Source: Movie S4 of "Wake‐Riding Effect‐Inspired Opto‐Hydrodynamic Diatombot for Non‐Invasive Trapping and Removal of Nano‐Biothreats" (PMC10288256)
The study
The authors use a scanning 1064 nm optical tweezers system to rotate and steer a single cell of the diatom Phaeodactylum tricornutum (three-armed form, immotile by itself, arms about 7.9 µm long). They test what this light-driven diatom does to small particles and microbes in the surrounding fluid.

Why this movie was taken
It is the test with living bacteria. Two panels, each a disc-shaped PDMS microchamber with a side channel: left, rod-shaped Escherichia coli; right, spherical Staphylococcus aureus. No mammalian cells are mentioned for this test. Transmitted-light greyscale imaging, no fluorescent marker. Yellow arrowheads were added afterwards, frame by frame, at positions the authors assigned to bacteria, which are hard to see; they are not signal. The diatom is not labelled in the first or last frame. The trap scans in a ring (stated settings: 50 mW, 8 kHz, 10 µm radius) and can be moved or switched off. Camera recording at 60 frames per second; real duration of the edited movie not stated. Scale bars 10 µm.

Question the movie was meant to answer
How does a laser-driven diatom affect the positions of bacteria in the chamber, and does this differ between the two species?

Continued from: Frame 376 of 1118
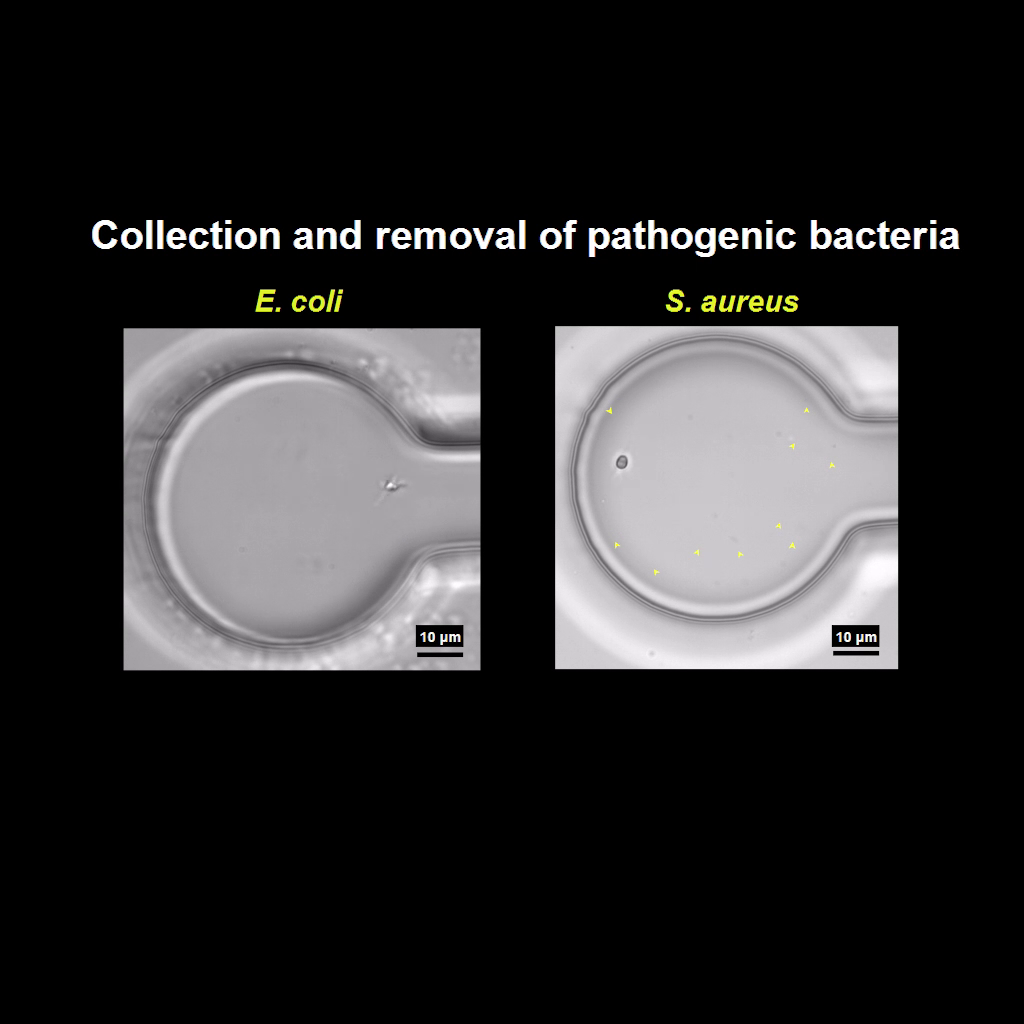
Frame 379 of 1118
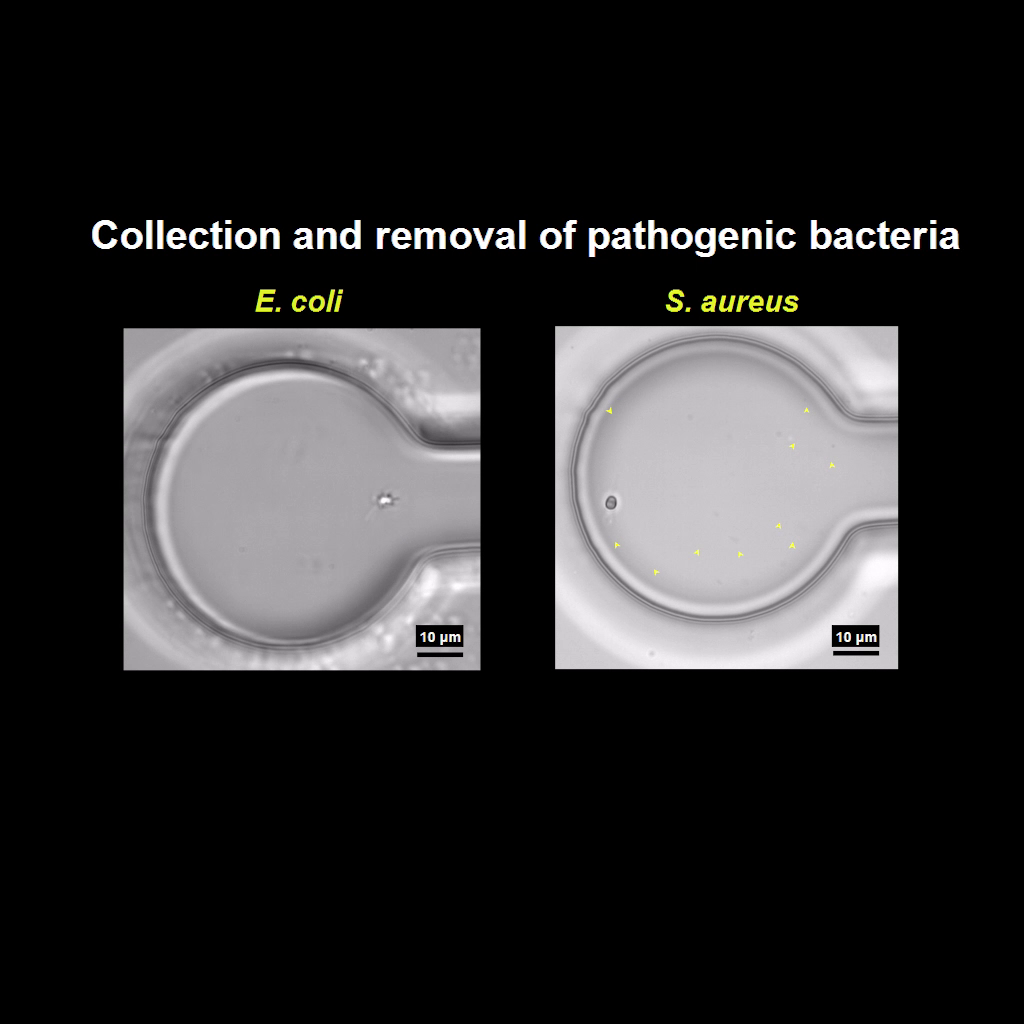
The *S. aureus* diatom keeps circling, but neither bacterial population responds over these three frames. The *E. coli* diatom shifts about 3 µm at the channel mouth, a shorter step than in its recent loops. Its long faint arm still points back toward the chamber and a shorter one toward the channel, as it did throughout those loops. It has therefore been carried along its path with little net turning, so any stirring here comes from a body and arms dragged round a loop rather than from a cell turning in step with its orbit. Its core contrast changes abruptly too, which could be a slight tilt or a cut. No *E. coli* remain marked to test the flow.

The *S. aureus* diatom travels about 9 µm along the far wall and stops roughly 9 µm from the nearest marked coccus, with a faint arm-like extension now showing. All ten marks hold still, so this pass shows no collection, although marks may lag behind the cells.

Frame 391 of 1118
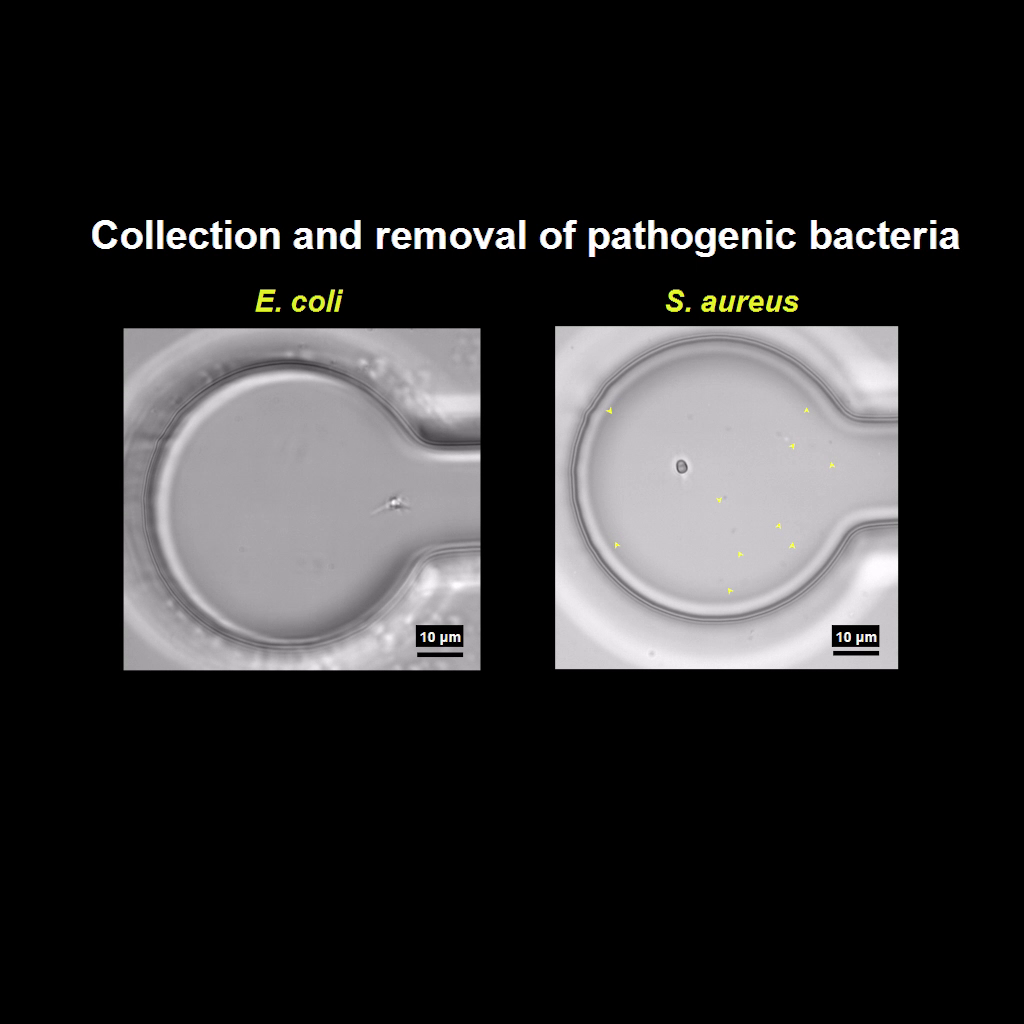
The *S. aureus* diatom is probably stirring a broad region rather than picking up only the nearest cocci. It circles counterclockwise (as viewed), then is moved about 12 µm farther into the chamber, its largest step here. Early in that loop two lower cocci marks shift together by more than 10 µm, with net movement toward the channel side. The diatom is over 10 µm from both, while a mark about 6–7 µm from it stays still. This fits circulating flow better than capture by contact. All ten remain and none moves afterward, so the marks are probably updated intermittently, and their jumps cannot give bacterial speeds.

A faint, unmarked speck seems to follow the diatom, then lag and slow as it leaves. If it is a coccus, this suggests viscous drag rather than attachment.

The *E. coli* diatom has stopped looping: it stays within a few micrometres at the mouth with its arms spread, creeping about 1 µm or less per step. With no marked rods left, its effect cannot be tested.

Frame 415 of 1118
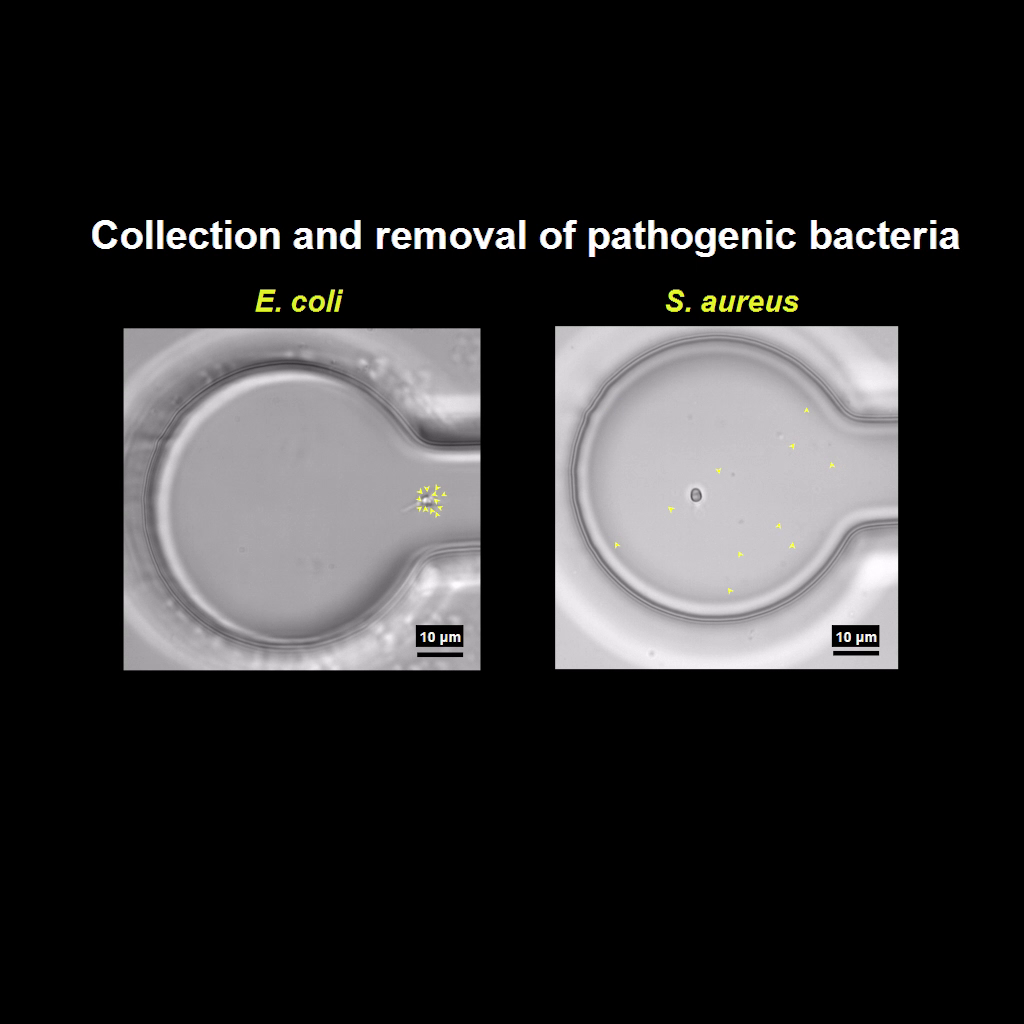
*E. coli* now appear concentrated around the diatom instead of simply missing. As it enters the channel, about 7 µm from its last position, the authors place roughly a dozen marks around it at once, close to the starting number. The earlier losses therefore probably record rods gathered and carried unmarked, by local flow or the trap. Individual rods are not resolved in the cluster yet. The diatom then parks there, with its long arm pointing back toward the chamber, so the orbital stirring has ended and the trap is simply holding it.

The *S. aureus* diatom completes two counterclockwise (as viewed) loops about 12 frames each, shifting inward overall. The coccus marked near the upper far wall follows that sense of turning, moving inward and then more than 10 µm down; a faint speck beside its mark supports the move. Its last mark shift may be mostly re-placement, as the speck barely moves. A central mark moves about 7 µm up on the loop's opposite side, also fitting a vortex. The other eight stay put, so entrainment looks local.

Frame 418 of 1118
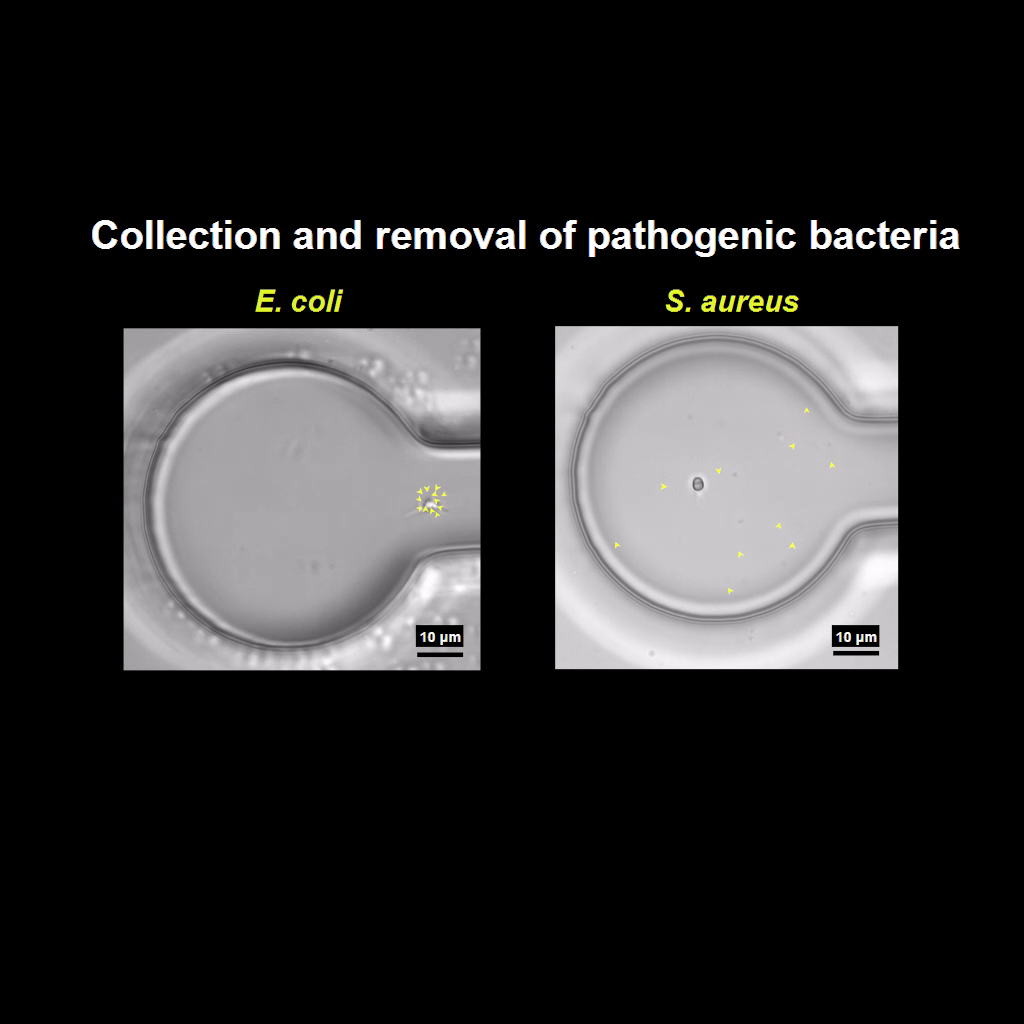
The *E. coli* diatom remains parked in the channel among its marks. Its core shifts about 1 µm in one step and a second thin arm becomes visible on the channel side, while the longer arm still points toward the chamber. That suggests a small trap movement or tilt, or a focus change, rather than spinning. All the surrounding marks stay exactly where they were, so they don't show rods being carried along. At so small a shift, they don't argue against a trapped cluster either.

The *S. aureus* diatom moves about 2.5 µm toward the upper wall, as expected on the channel-side, rising part of its counterclockwise loop (as viewed), and the coccus mark beside it moves about 5 µm the same way. This fits fluid dragged along by a passing cell, so close to the diatom a coccus can follow the local stroke rather than the wider circulation. The arrowhead has also been reoriented, so part of the shift may be re-placement. The other nine marks stay put, one only about 5 µm from the diatom, so any entrainment is selective and all ten marked cocci remain uncollected.

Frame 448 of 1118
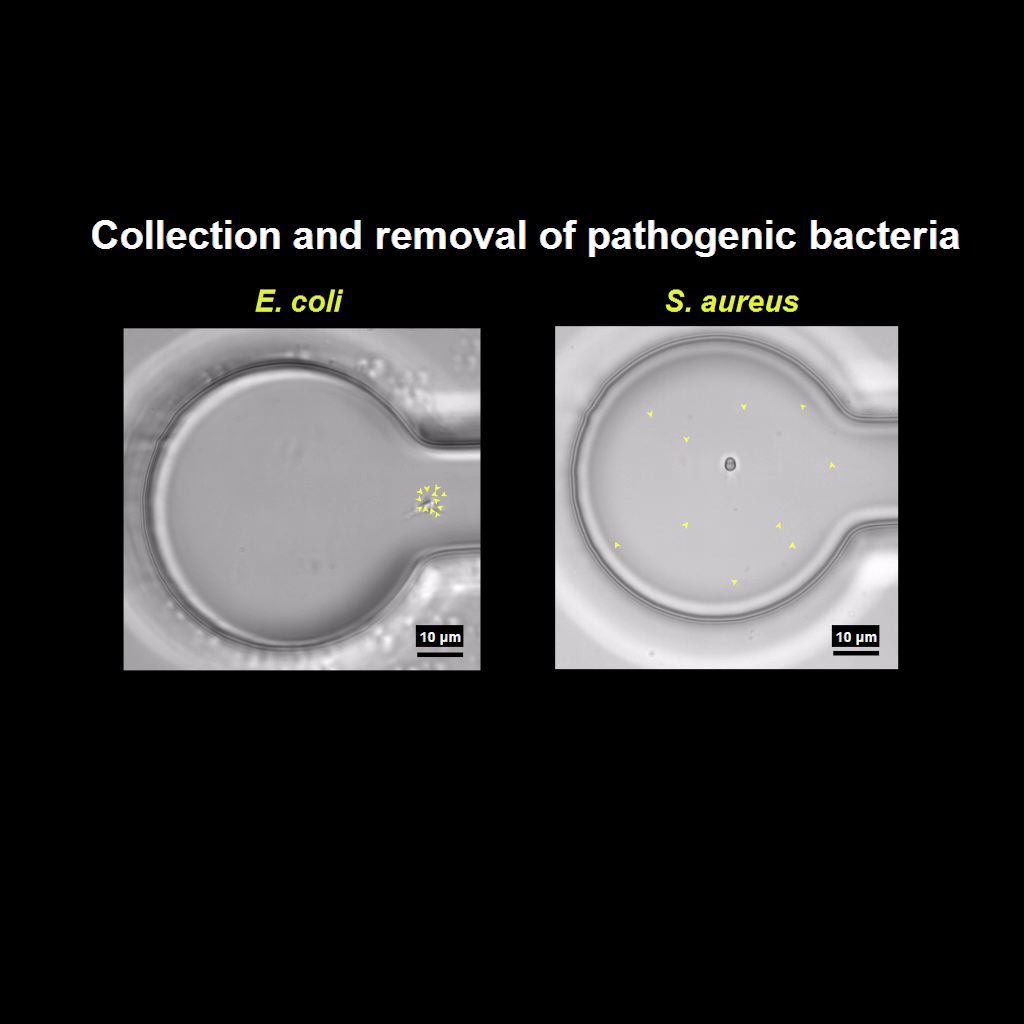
The *S. aureus* diatom is stirring its chamber without collecting cocci. It is carried about 8–17 µm between sampled positions, in an order that fits more counterclockwise loops (as viewed). Marks follow that sense in sequence: a lower one rises on the channel side, one on the far side moves down and inward, then the upper group shifts away from the channel, some by apparently 10 µm or more. These moves follow the circuit rather than converging on the diatom, which favours viscous entrainment in a vortex over laser pull. Six of ten marks end displaced, so "local" entrainment was too narrow, though jumping marks make individual paths uncertain. Three near the channel and one by the lower far wall stay put, suggesting weaker flow there. All ten remain, now spread farther from the exit.

In the *E. coli* channel, the diatom only wobbles, its long arm still pointing toward the chamber. The surrounding marks never move, so they record a claimed cluster, not ongoing transport or spinning.

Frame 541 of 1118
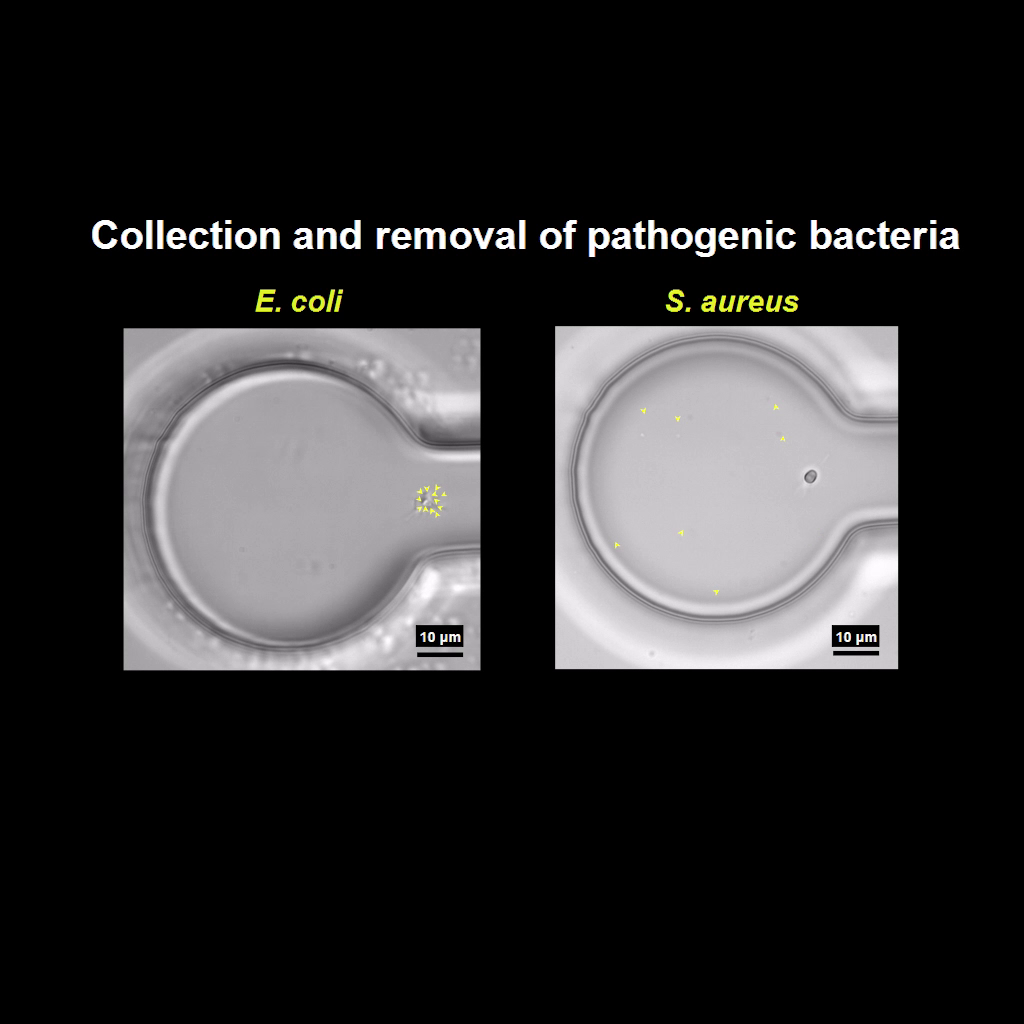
*S. aureus* is now being collected as well as stirred: its marks fall from ten to seven, and all three vanish when the orbiting diatom is within about 2–4 µm. One is among the lower cocci, one is nearer the channel, and the third is first displaced from beside the lower channel corner to the mouth before it goes. The diatom reaches them because the centre of its counterclockwise loop (as viewed) has been moved about 15 µm toward the channel side. The still marks near the channel did not, then, mean permanently weak flow there. None is visibly carried, so loss from focus or an unmarked cluster remains possible.

Most other marks still shift counterclockwise around the chamber, fitting viscous entrainment; the lower far-wall one stays put. From early in the interval the diatom's visible arm keeps pointing toward the channel while the cell completes loop after loop, so it orbits without spinning in the plane.

The *E. coli* diatom only wobbles in the channel. Later, a small dark body shows beside it on the chamber side, within or next to the unchanging marks; it could be a bacterium or an arm, so it is weak evidence for a cluster.

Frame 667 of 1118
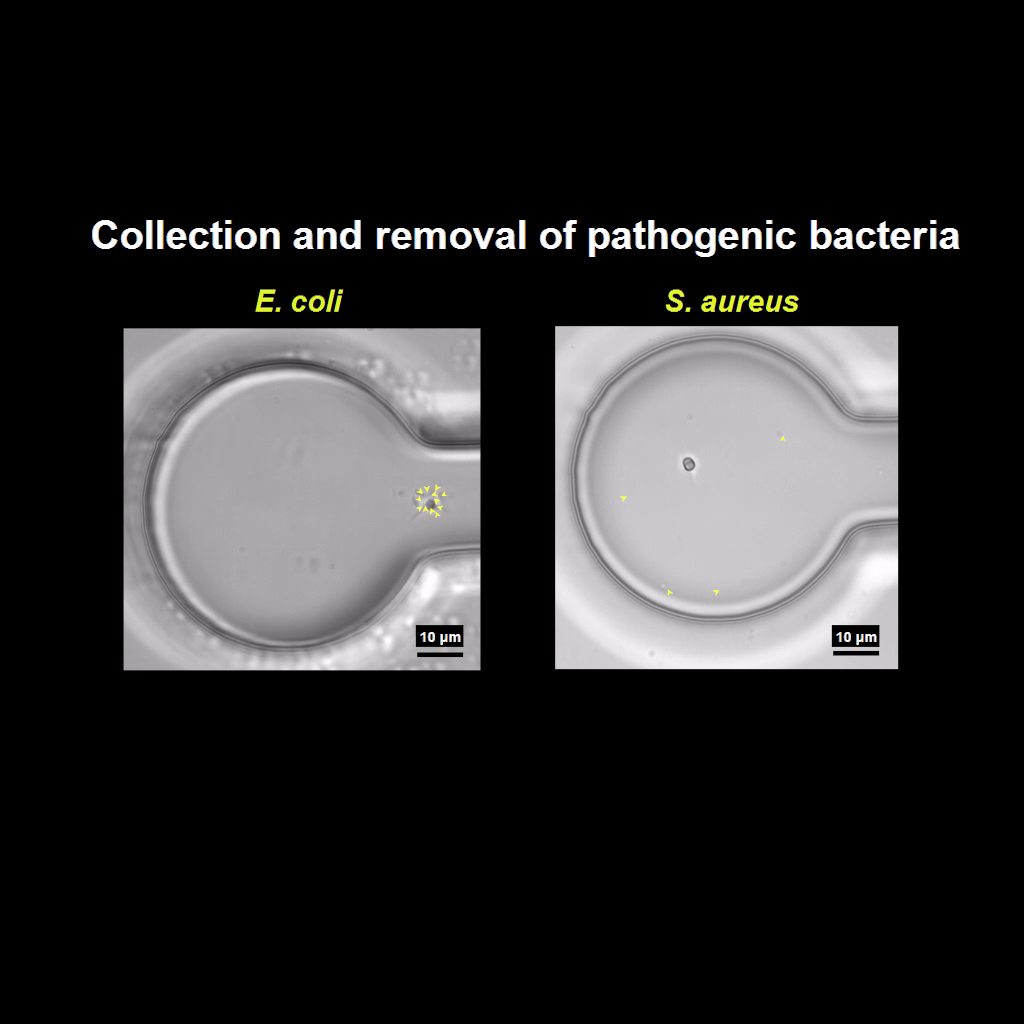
The *S. aureus* diatom drives circulation through most of its chamber while clearing it. All thirteen measurable mark shifts are counterclockwise (as viewed): inward along the upper side, down the far side, and toward the channel and up. Faint specks beside or near some marks move the same way, giving independent support for viscous flow. Even the long-still mark by the lower far wall shifts about 15 µm along it, with a speck beside its new place, so that coccus was probably in slow flow rather than stuck.

Marks fall from seven to four, and the lost ones go when the diatom is within about 3–5 µm; one mark, with a speck beside it, lies just below the diatom shortly before vanishing. That strengthens local capture, by flow or trap, over chance loss from focus. The mark near the upper channel corner stays even when the diatom comes within 5 µm; the speck beside it never moves, so it may be debris. The diatom's arm axis changes little over about ten loops, so it orbits without continuous spinning.

In the *E. coli* channel, rod-shaped bodies become visible around the parked diatom. One short rod lies a few micrometres to its chamber side and fainter ones lie farther out, changing place and angle while the marks stay fixed. They are probably *E. coli*, the first direct sign that real cells surround it.

